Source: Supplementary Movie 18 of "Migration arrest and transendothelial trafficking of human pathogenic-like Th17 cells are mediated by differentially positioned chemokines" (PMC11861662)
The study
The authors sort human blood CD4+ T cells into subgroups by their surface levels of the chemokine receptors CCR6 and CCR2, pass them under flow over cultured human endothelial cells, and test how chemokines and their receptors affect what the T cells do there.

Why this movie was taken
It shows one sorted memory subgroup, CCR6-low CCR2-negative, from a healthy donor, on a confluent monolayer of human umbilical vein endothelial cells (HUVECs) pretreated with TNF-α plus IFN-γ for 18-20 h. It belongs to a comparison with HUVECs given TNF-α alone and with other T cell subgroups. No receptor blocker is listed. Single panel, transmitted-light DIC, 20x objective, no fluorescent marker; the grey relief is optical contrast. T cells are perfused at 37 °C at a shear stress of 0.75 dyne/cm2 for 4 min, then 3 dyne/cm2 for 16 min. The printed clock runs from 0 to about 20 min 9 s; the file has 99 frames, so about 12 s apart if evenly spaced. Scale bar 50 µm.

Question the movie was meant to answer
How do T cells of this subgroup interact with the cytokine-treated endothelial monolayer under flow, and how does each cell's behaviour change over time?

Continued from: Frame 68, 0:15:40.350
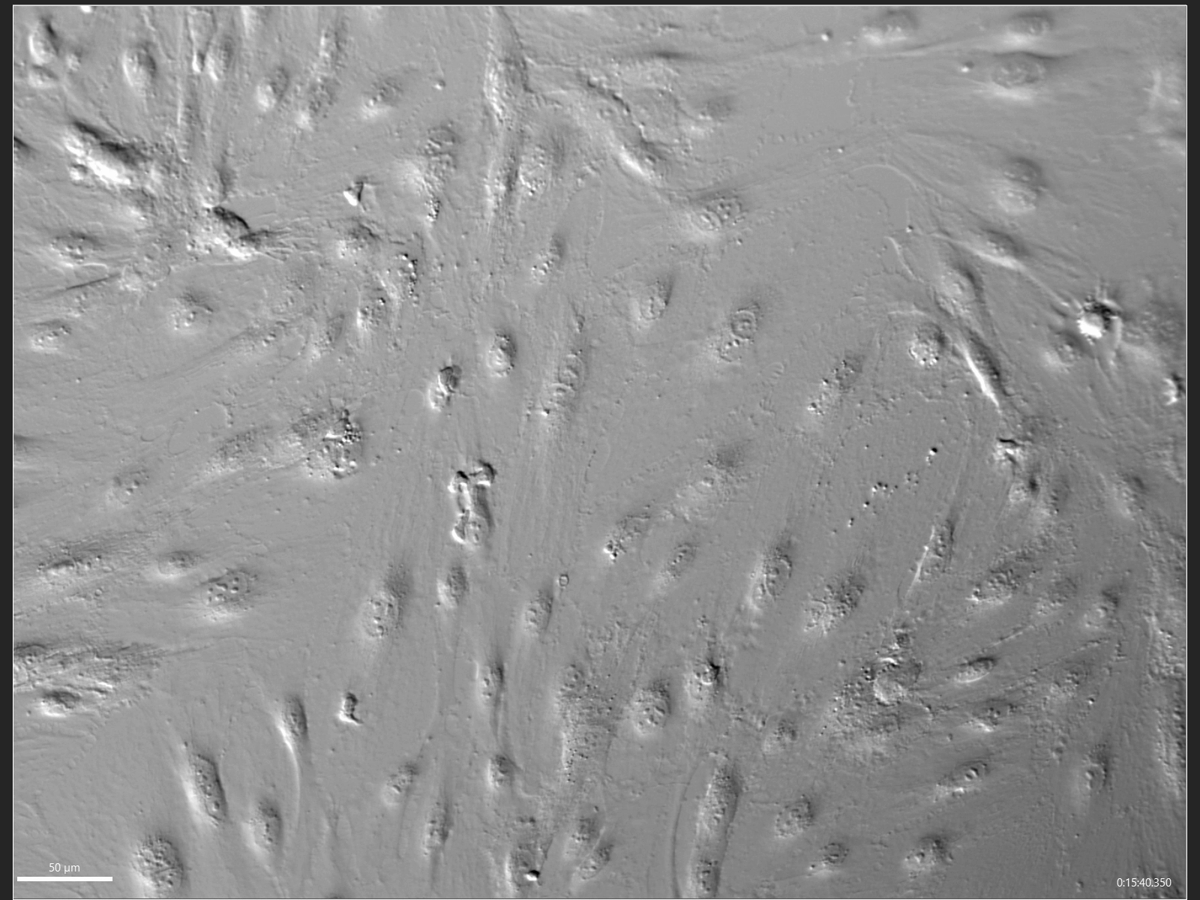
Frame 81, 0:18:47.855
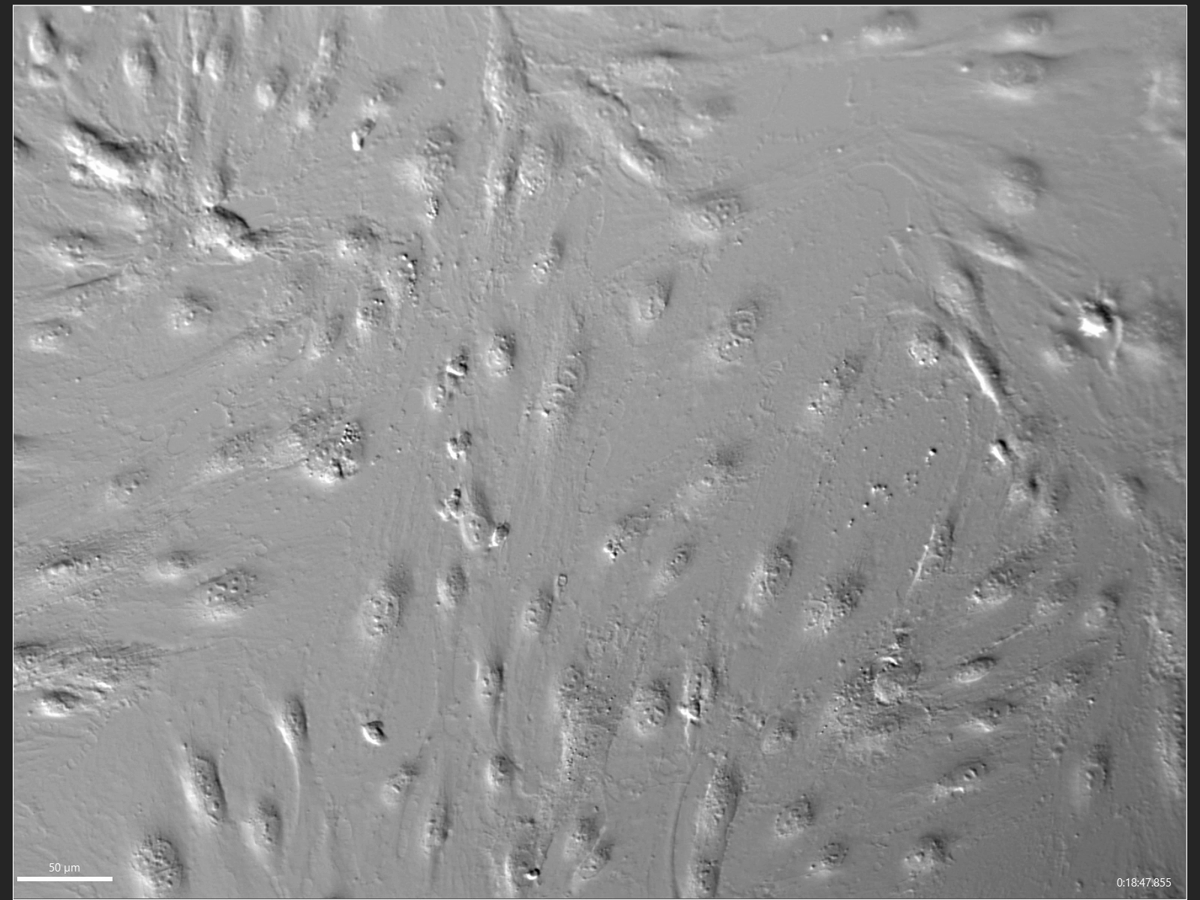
The T cell cluster around the left-centre HUVEC nucleus has resolved into three cells, so adhesion to the endothelium still outweighs any lasting contact between them. One T cell bent into a crescent and slid around the lower end of the nucleus, a path that fits squeezing beside or beneath it. The other two moved apart, and within the last minute their rod-like outlines broke into low, textured lobes. They may be entering the endothelium, but earlier cells regained relief after similar changes. Their separation weakens my idea of successive entry at one permissive site.

The T cell right of centre travelled the length of its HUVEC nucleus as a dark, low body overlapping the nucleoli, then came out as a ragged body at the far end. The nucleus itself gained relief and a ridge extended from its end, so the T cell probably pushed or pulled it in passing; which layer it occupied is unclear. The T cell in the vesicle-rich HUVEC likewise stayed visible and crossed toward the opposite side, about 20 µm. The upper-left T cell crawled nearly 30 µm, about 9 µm/min, and narrowed; the lower-left one covered about 18 µm and stayed raised. The T cell near the upper right edge crawled out of view over about two minutes rather than detaching. Crossing therefore remains asynchronous and often unresolved, while adhesion holds.

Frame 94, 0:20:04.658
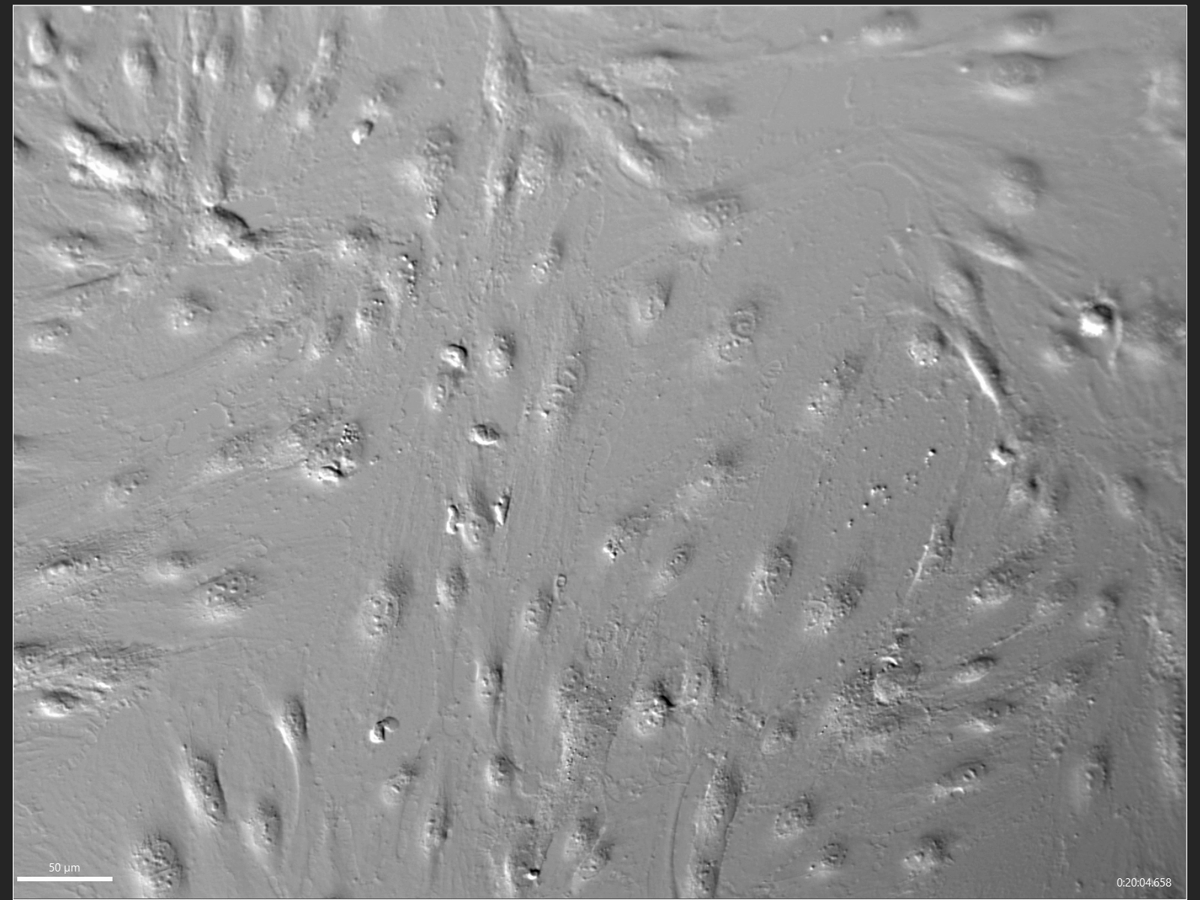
The T cells end the assay still adherent and motile under 3 dyne/cm2, and several that seemed to be entering the endothelium have come back into relief. In the left-centre group, one of the cells that had broken into low lobes re-formed as a raised, textured oval about 15 µm away, and the other narrowed into a sharp body against the HUVEC nucleus. Their low lobes were therefore not evidence of completed entry: reversible spreading or probing is the simplest reading, although a partial entry followed by withdrawal would look the same. The crescent-shaped cell travelled about 12 µm up the side of that nucleus, still either beneath it or alongside.

The T cell right of centre left its HUVEC nucleus and slid about 14 µm to the neighbouring one within about a minute, so it remains mobile, though its layer is unclear. The raised edge on the vesicle-rich HUVEC is the T cell that had merged with it, now at the opposite margin with much of its relief regained. The upper-left and lower-left cells shortened with little displacement; the final views are less than a second apart, so stillness there does not mean crawling stopped.

Overall, integrin-type adhesion looks durable, while completed diapedesis remains unproven in DIC.

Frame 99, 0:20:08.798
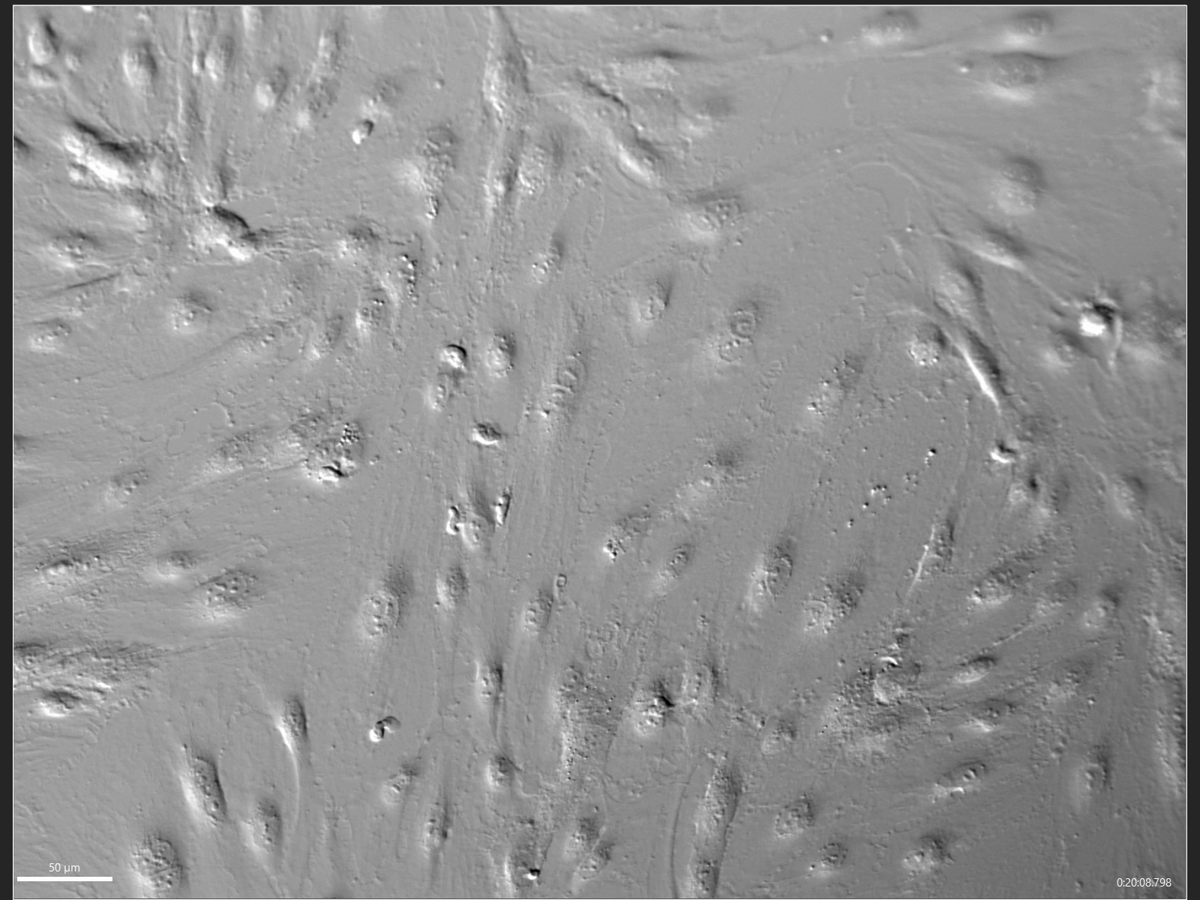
The T cells hold their positions on the endothelium over these last 4 s while their edges keep changing slightly, with no clear arrest, detachment or crossing. The cells of the left-centre group and the lower-left cell shift by less than about half a micrometre, yet their outlines and internal folds alter progressively while most neighbouring HUVEC features do not, so actin-driven remodelling continues. At the roughly 10 µm/min crawling seen earlier, a cell would advance only about 0.7 µm, so this near-stillness does not mean migration has stopped. It does show that the adhesions resist 3 dyne/cm2 without slipping: the raised oval cell, its neighbours at the left-centre HUVEC nucleus and the lobed lower-left cell are not dragged downstream, as expected of firm, probably integrin-mediated anchorage.

The closer spacing of these views, about 1 s, adds one point. A T cell rolling at typical selectin-supported speeds should appear in several successive positions, and none is evident. New capture has therefore probably ceased, most likely because few T cells are still being perfused, although cells streaming past freely could be missed. Which of the flattened cells, if any, lie beneath the monolayer remains unresolved.

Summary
TNF-α plus IFN-γ primes HUVECs to capture T cells. From other work, selectins, VCAM-1 and ICAM-1 support adhesion, while CXCR3 ligands can activate integrins; none of these is visible here. At 0:00 the monolayer was almost free of T cells. During low shear most contacts were brief, but by 4:00 about eleven T cells had arrested, some polarizing within 15 s of landing and others only after a minute or more. All of these withstood the rise to 3 dyne/cm² (5:11) and then crawled in differing directions, the fastest at 10-15 µm/min, so shear drag alone did not move them. No arrest was seen after the rise. From about 5:30 the first arrested cell, and later others, lost surface relief beside HUVEC nuclei, suggesting crossing, most widely around 15:40. Several later regained relief, notably at 12:35 and 20:05, so reversible flattening or probing explains at least some episodes. Firm adhesion held to 20:09: nine cells remained, and two others crawled out at the right edge (by 14:00 and 17:30), so no arrested cell was seen to detach.

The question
The movie answers this partly. It clearly shows that CCR6-low CCR2-negative T cells can arrest (2:06-4:00), polarize, resist higher shear (5:11) and crawl for many minutes (7:19-20:05). Individual cells differ: some stay raised, whereas others alternate between flat and raised forms. Diapedesis is probable for the first arrested cell, which slid a flat lobe out of a shrinking raised body (5:26-6:23) and then crawled flat around a HUVEC nucleus (7:19-12:35). Researchers using the same kind of flow assay scored crossing by DIC and confirmed migration under the monolayer by confocal microscopy for another T cell type (PMC5869018), but here DIC alone cannot fix the layer of each cell. Rolling cannot be judged at 14 s intervals. In the study's movie of this subgroup with the CXCR3 antagonist AMG 487, round cells touched down but I saw none retained in the first minute after the shear rise. That fits chemokine-dependent arrest, yet single movies, possibly from different donors, do not prove it. In the Figure 4a movie of this subgroup, some cells also stayed attached after the rise, so one field each cannot measure what IFN-γ adds.

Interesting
First, T cells repeatedly faded and recovered: one flattened at the granular strand by 4:00 and was raised again by 5:11, and one right of centre faded between 7:19 and 10:04 and again from 14:15. This could be incomplete or reversed diapedesis, or flattening on top. I am confident of the fading but not its cause; confocal imaging with labelled T cells and VE-cadherin would separate these.

Second, T cells often lingered beside or slid around HUVEC nuclei, as at left-centre from 15:40 to 20:05, and one HUVEC nucleus right of centre gained relief and a ridge as a T cell passed along it (16:30-19:00). Nuclear bulges might guide crawling or shelter cells from flow, and T cells may push on nuclei. Confidence is low, because nuclei are common landmarks; compare tracks with randomized positions and with ICAM-1 and height maps.

Third, one T cell landed on a vesicle-rich HUVEC at about 3:00, crawled off it by 7:00, then turned back, re-entered it by 15:40 and crossed to its opposite margin by 20:05. Local stress, adhesion molecules or alloantigen on IFN-γ-induced MHC class II could draw a T cell back. This is speculative, from one cell; test with repeated fields, stress markers, MHC class II blockade and T cell calcium imaging.

